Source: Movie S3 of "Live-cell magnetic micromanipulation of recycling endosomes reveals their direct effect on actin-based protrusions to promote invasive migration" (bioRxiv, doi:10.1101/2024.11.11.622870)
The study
The authors put GFP-coated magnetic nanoparticles (GFP-MNPs) into A2780 human ovarian cancer cells and use a magnetic tip to pull on Rab25, a regulator of endosome recycling, carrying an anti-GFP nanobody that binds the particles. They ask how Rab25 position relates to actin and cell shape.

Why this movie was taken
It tests Rab25 dC, a mutant lacking the C-terminal membrane attachment site. Cells stably express the mutant and Lifeact-iRFP670 on fibronectin-coated glass (2D); GFP-MNPs were microinjected. Spinning-disk confocal. Left, top to bottom: F-actin (Lifeact, intensity-coded colours), GFP-MNPs (green), nanobody-mCherry-Rab25 dC (orange). Right: merge of GFP-MNPs, F-actin and brightfield; the white box appears to mark the area shown at left. The magnetic tip is a dark shadow in brightfield. Blue arrowheads were added by the authors. It opens with a title card. A frame every 5 s for 45 min; the clock (min:s) starts at about 5 min, just before the magnet approaches. Scale bar 20 µm.

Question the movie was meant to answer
With the magnet nearby, do the particles, Rab25 dC, F-actin or the cell outline change, and if so where and when?

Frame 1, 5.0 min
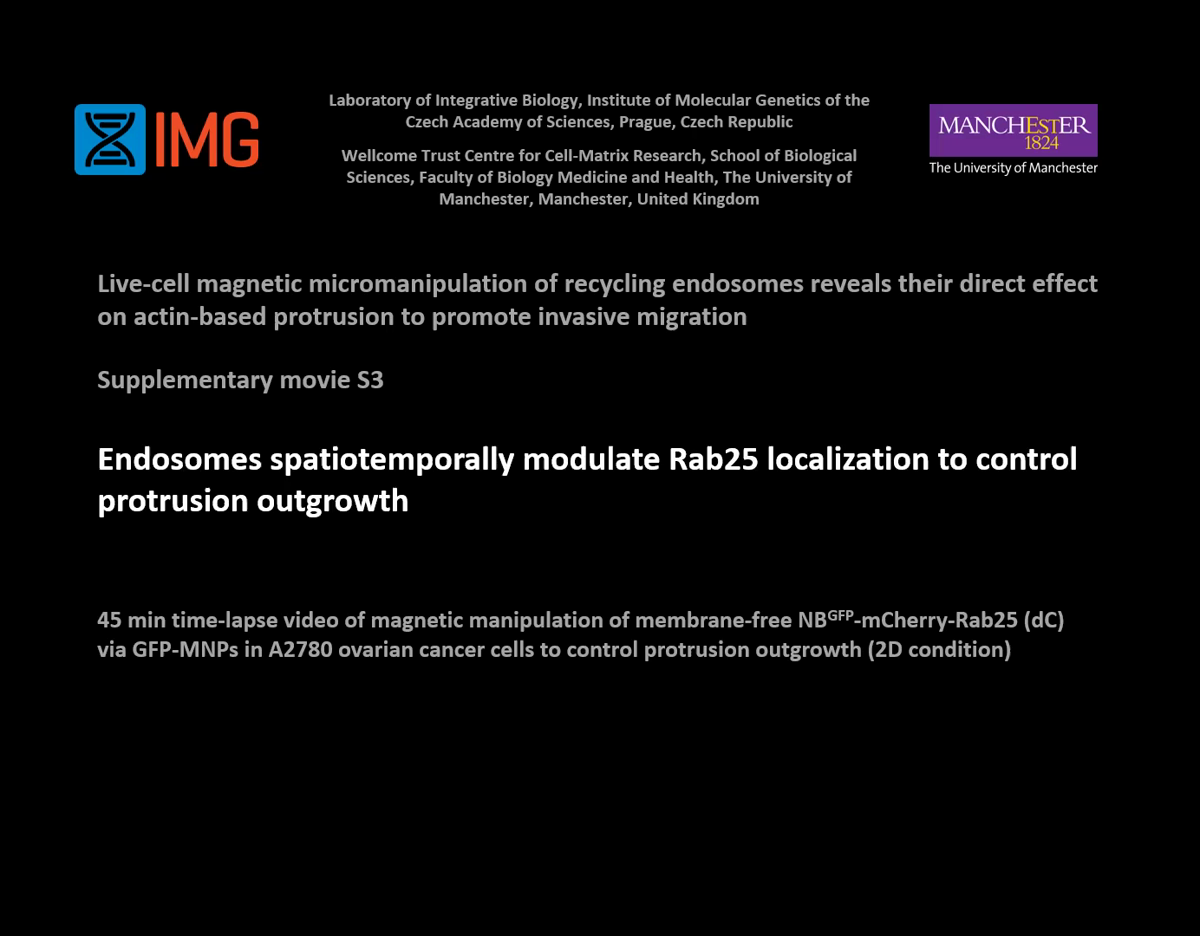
Rab25, a small GTPase of the Rab11 family, normally anchors to recycling endosomes through lipid groups added to C-terminal cysteines. In A2780 cells, earlier work linked it to the return of α5β1 integrin, the fibronectin receptor, to the front of invading cells. Protrusion itself depends on actin polymerising against the plasma membrane while adhesions hold the new edge to the fibronectin, so endosome delivery and actin assembly could be coupled at the same site.

The dC mutant loses the membrane anchor, so it should be largely cytosolic until its anti-GFP nanobody captures it on the GFP-MNPs. Pulling the particles then asks whether Rab25 concentrated in one place, without its own attachment to endosomes, can alter actin and the cell edge. It may still bind effectors and thereby recruit endosomes indirectly, if enough of it is GTP-loaded. Particle crowding or mechanical force on the cortex could also move the edge, and this movie alone may not separate these.

The cell's state is not yet visible: this frame is a title card, which calls the construct "membrane-free" and states the authors' conclusion about protrusion outgrowth. The baseline positions of particles, Rab25 dC, F-actin and cell edge must come from the first images.

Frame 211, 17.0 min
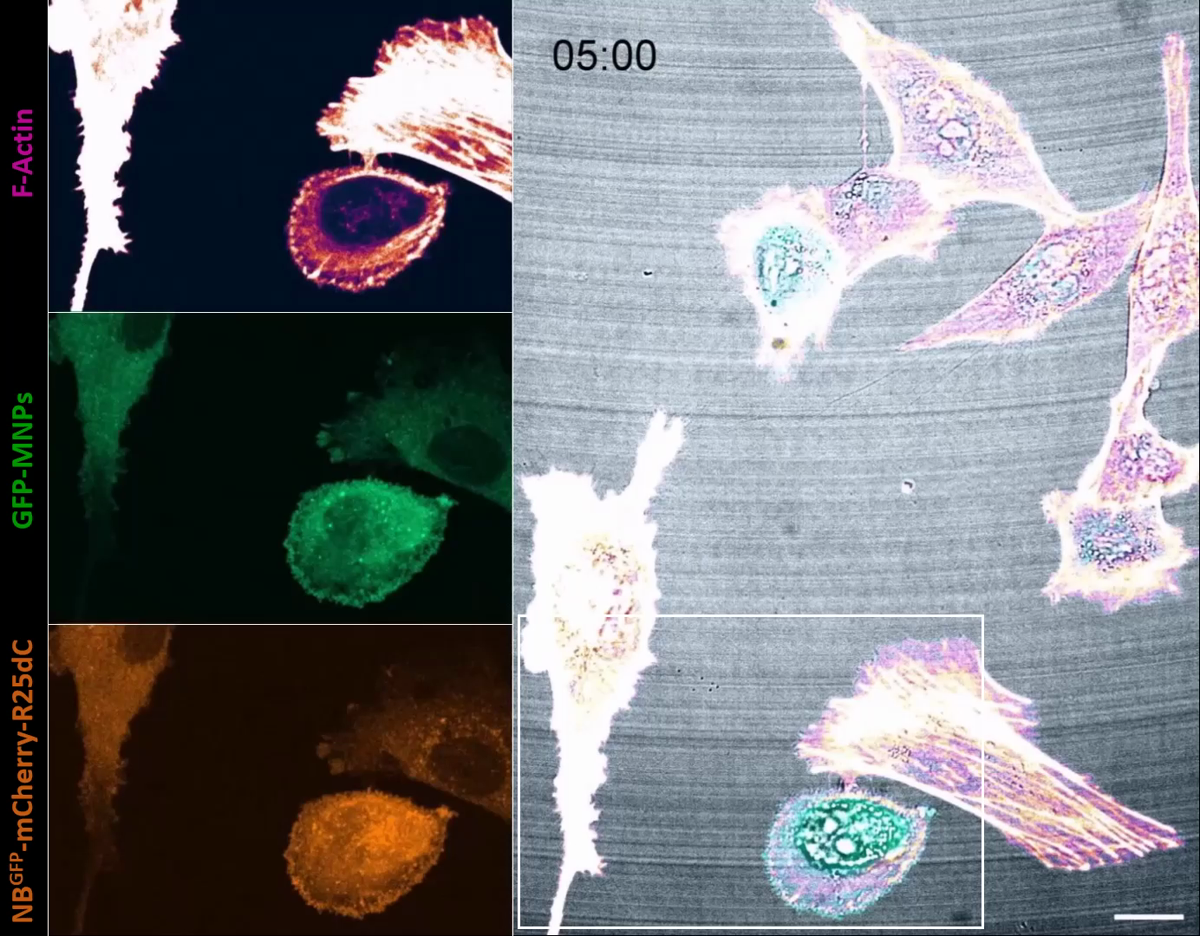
The boxed oval cell is at baseline: it is spread on fibronectin without a dominant protrusion, apart from a small pointed corner on the side next to the spread neighbour, and the particles have not been gathered to one side. Its GFP-MNP signal is roughly two to three times that of its two neighbours, so it is probably the injected cell here. The particles fill its cytoplasm, with scattered puncta and some signal along the ruffled margin. Rab25 dC is similarly broad, as expected if nanobody binding couples it to dispersed particles, though unbound cytosolic protein would look much the same. It is, however, relatively brighter over and beside the nuclear region, where the particles are not, so part of the mutant may already be distributed independently of them.

F-actin forms a peripheral band with short bundles, broader on the side away from the spread neighbour, to which thin actin-rich strands connect it. That neighbour has long stress fibres and much stronger Lifeact signal, which may reflect reporter expression as well as actin.

No magnet shadow is visible at clock 05:00, so this small asymmetry predates the pull, and later accumulation or outgrowth must be judged against it.

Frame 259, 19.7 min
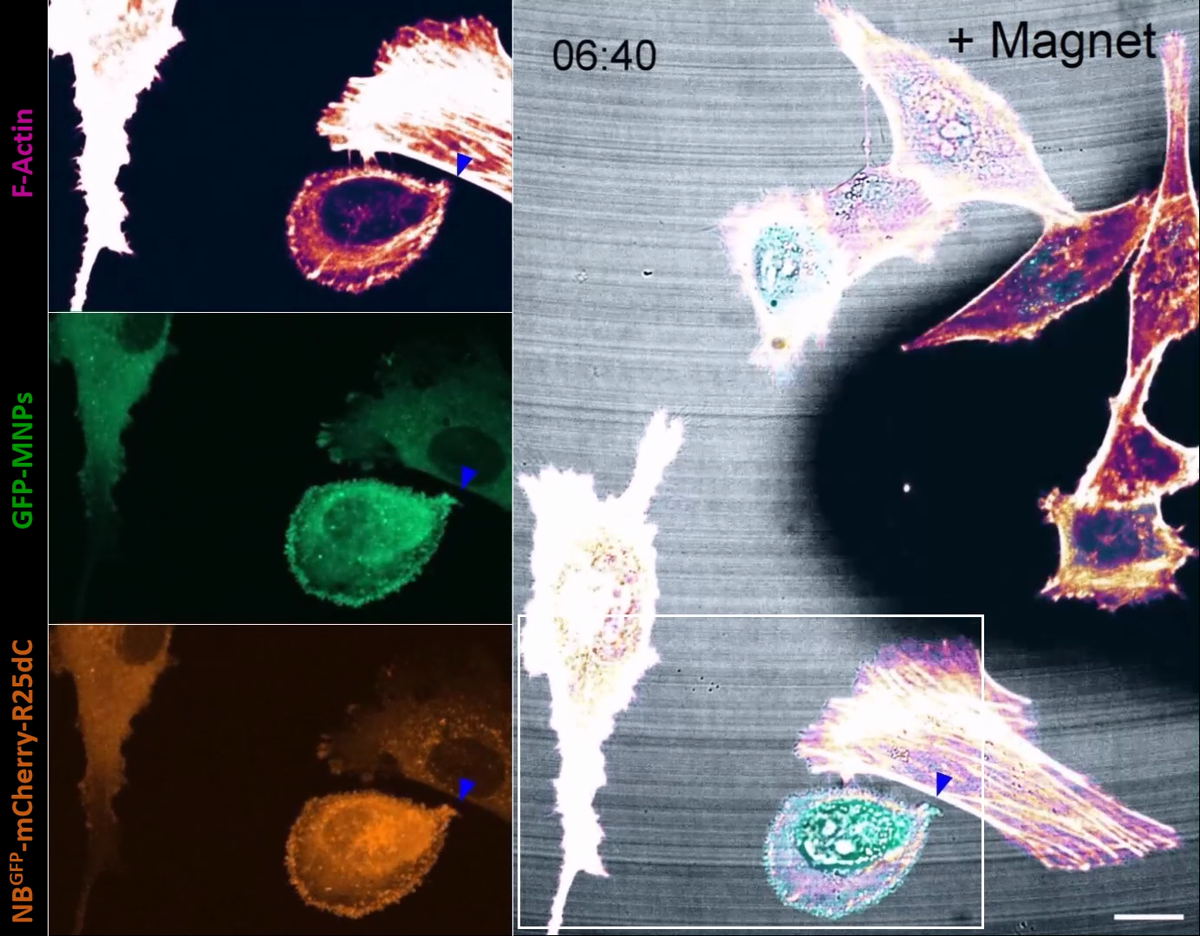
The injected cell is under magnetic load and its cargo has just begun to shift. GFP-MNPs behind the small pointed corner are about a fifth brighter than at 05:00 while those in the far lamella are unchanged, and most of that rise comes after about 06:00; Rab25 dC rises there too, but less. There is still no distinct cap, and the peripheral F-actin band and oval outline are nearly unchanged. The tip arrives by clock 05:20, sits roughly 45 µm from this corner from 05:40 to about 06:20, and is repositioned before nearing the spread neighbour at 06:40, so the force has probably changed in both direction and strength. Drift against crowding in cytoplasm would give such a slow, graded start.

The arrowhead marks the corner, which contains particles, Rab25 dC and F-actin and was there before the pull. It is slightly fuller now, but no more than ordinary edge ruffling could explain, so its presence alone is not evidence of induced outgrowth.

Cells under the tip look different in the merge because it blocks brightfield light, not because their actin changed.

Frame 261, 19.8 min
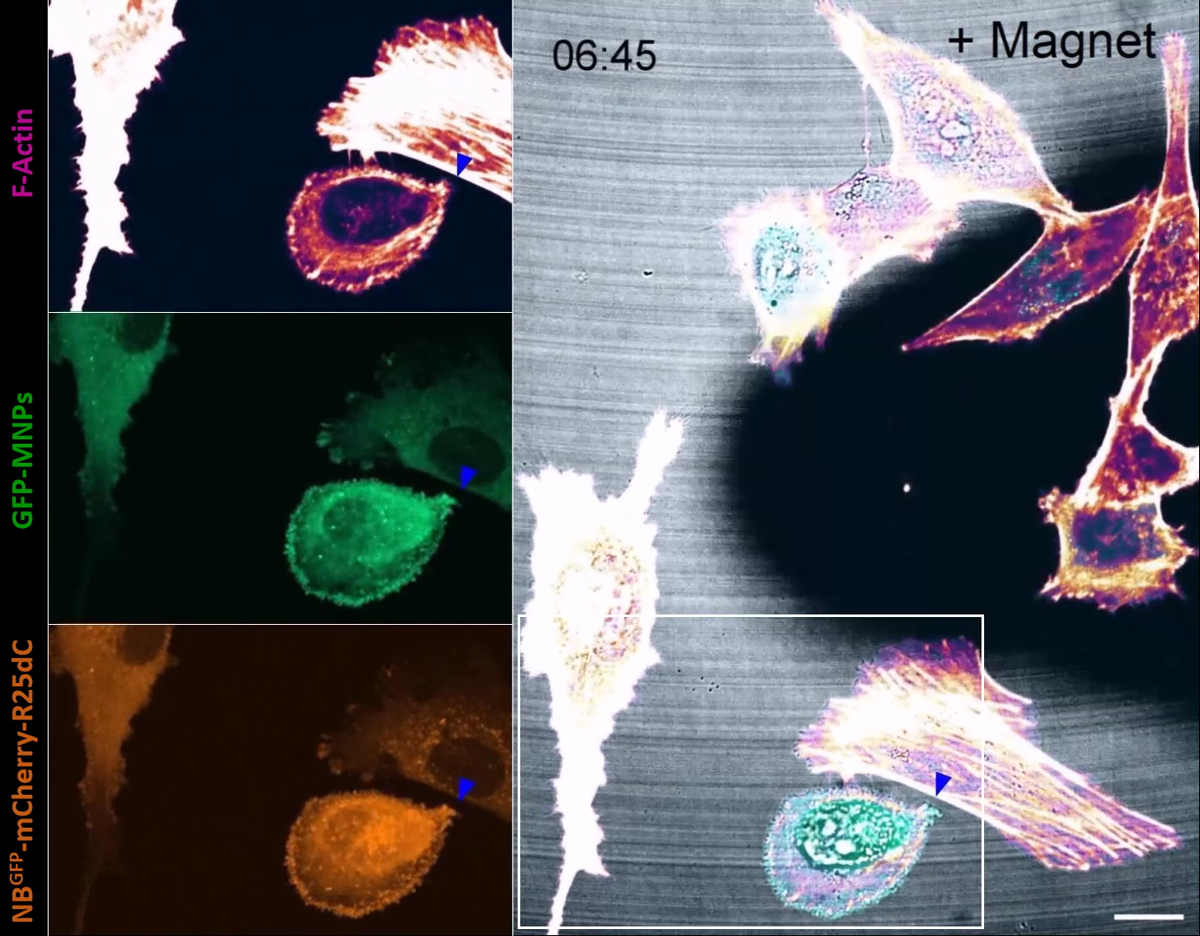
The injected cell does not visibly respond in these 5 s. Its GFP-MNPs and Rab25 dC remain spread through the cytoplasm and along the ruffled margin, with the same slight bias toward the pointed corner, the peripheral F-actin band keeps its pattern, and the corner neither lengthens nor gains signal. What changes is the load: the tip shifts sideways by roughly 20 µm, toward the particle-containing cell in the upper group, so the pull on the boxed cell has probably changed in direction and perhaps in strength.

Force on the particles follows the field gradient almost at once, but crowding, the actin mesh and any binding to organelles slow their net drift. Five seconds is therefore too short to say how this new position affects the gathering, or how closely Rab25 dC keeps up.

The upper cell's lower edge seems to gain actin structure only because the tip now blocks brightfield there; its outline is essentially unchanged.

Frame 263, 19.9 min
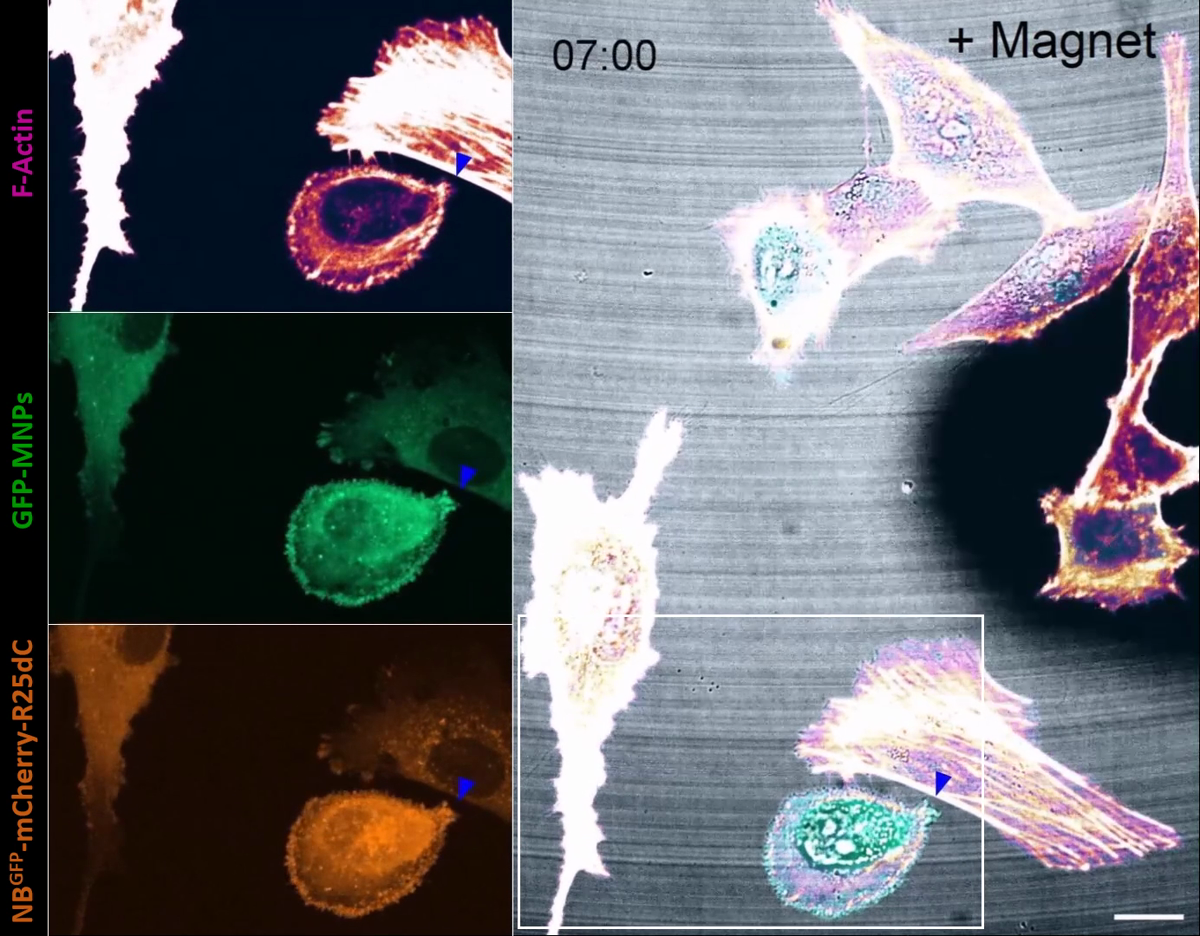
The injected cell has not formed a cap. GFP-MNPs and Rab25 dC fill the cytoplasm and ruffled margin, and their slight bias toward the pointed corner grows by no more than a few per cent; the peripheral F-actin band keeps its pattern and the corner has not clearly lengthened. By the clock only 15 s have passed, which is short for particles to drift through crowded cytoplasm, and shorter still for any signalling to actin to reshape the edge.

The load has changed again: the tip's leading edge withdraws sideways by about 60 µm. If the tip is the main source of the gradient, the pull now probably points closer to the direction of the existing corner, but its strength cannot be read from the shadow.

The upper cell's lower margin returns to its washed-out look once brightfield light reaches it, with its outline essentially unchanged. This supports the earlier reading that its apparent actin gain was optical, and shows no quick cortical response to the passing magnet.

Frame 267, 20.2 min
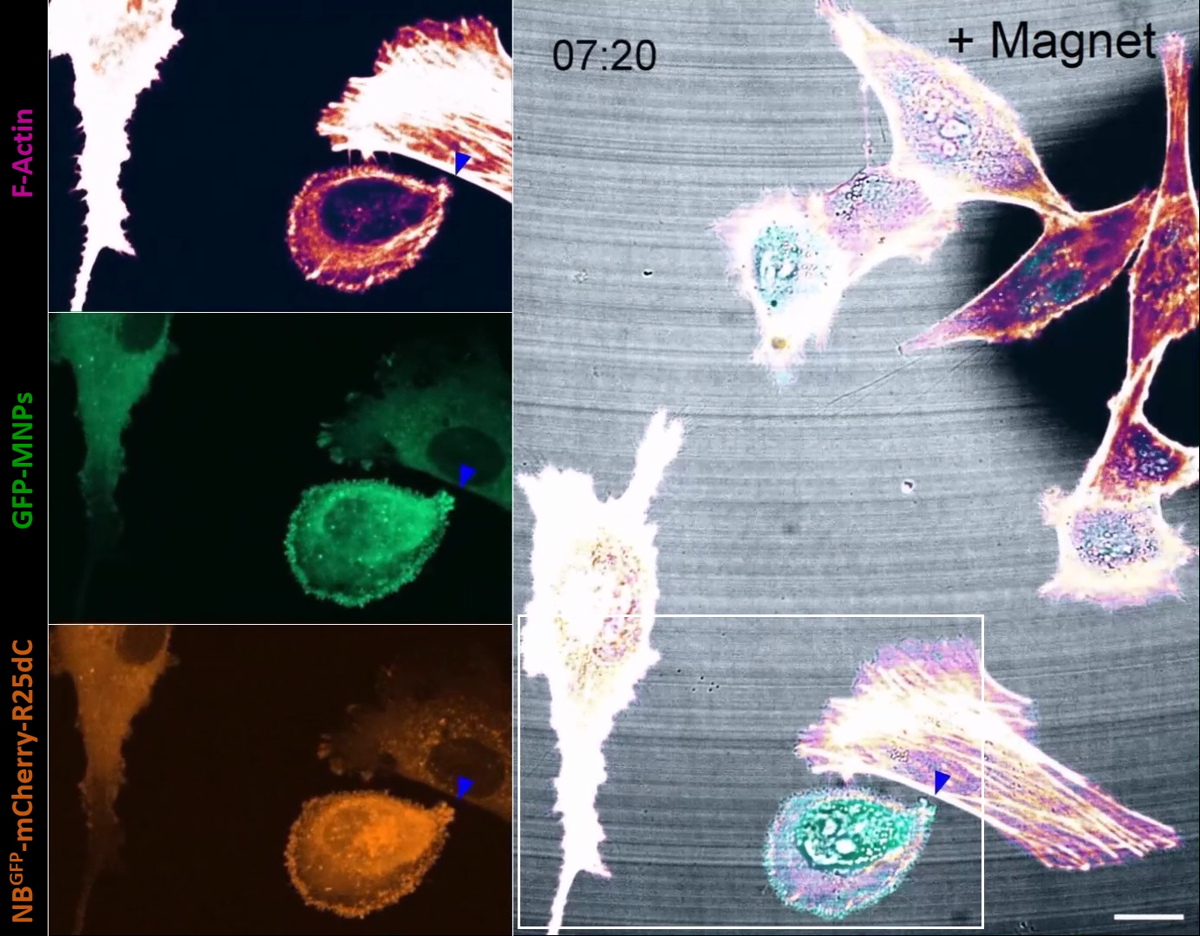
The injected cell goes on collecting cargo slowly behind the pointed corner: GFP-MNPs there are now about a quarter brighter than at 05:00 while the far lamella has barely changed, and Rab25 dC rises about a tenth. Neither yet forms a distinct cap, and the peripheral F-actin band keeps its pattern. The corner becomes slightly blunter and more knob-like in all three signals without advancing. A small ruffle folding back would explain that, so I would not count it as a response to Rab25 or to force.

The tip moves about 50 µm farther from this cell, toward the upper group, so its edge is now more than 100 µm away. Gradient force falls steeply with distance, so the pull is probably weaker, although the build-up has not stopped.

The spindle-shaped cell now under the tip keeps its few particle puncta near the cell centre and its outline unchanged. With the tip overhead, much of its pull may be vertical and hard to see in one plane. Its apparent actin gain, like the apparent loss in the cell just uncovered, again follows the brightfield shadow.

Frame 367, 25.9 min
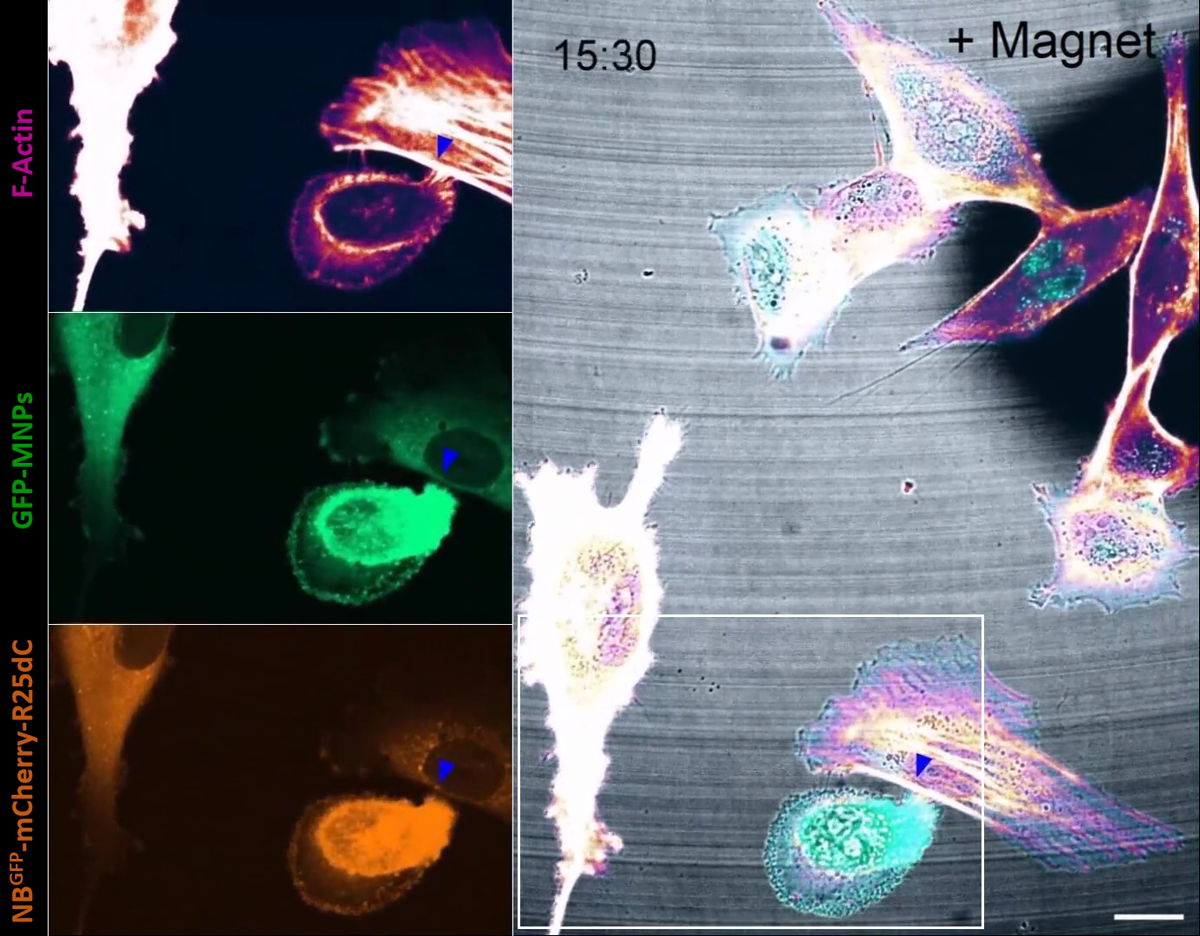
The injected cell now packs its cargo on the magnet-facing side. The bias that began near the corner steepens from about 07:55: GFP-MNPs fill the corner brightly by 08:45-10:05, and by 15:30 they form a dense cap that saturates the display. Rab25 dC follows the same path, so the nanobody coupling evidently works and much of the mutant moves with the particles. The tip stays still, more than 100 µm away, so the minutes-long build-up fits slow drift through crowded cytoplasm. The far lamella dims, but the neighbour's thin lamella dims too, so a rising focal plane may account for part of this; puncta remain along the far margin.

The corner responds in shape. It swells into a particle-filled knob that reaches the neighbour's margin by about 09:05 and extends roughly 3 µm by 10:50-12:05, then folds back as the whole facing corner broadens, so by 15:30 the cap has a blunt, wide front.

F-actin does not pile up inside the cap: it clears from the cap's interior, while short bundles remain at its outer margin and, from about 10:50, fine actin strands link it to the spread neighbour. These could be filopodia or tethers, and crowding alone might swell and blunt the corner.

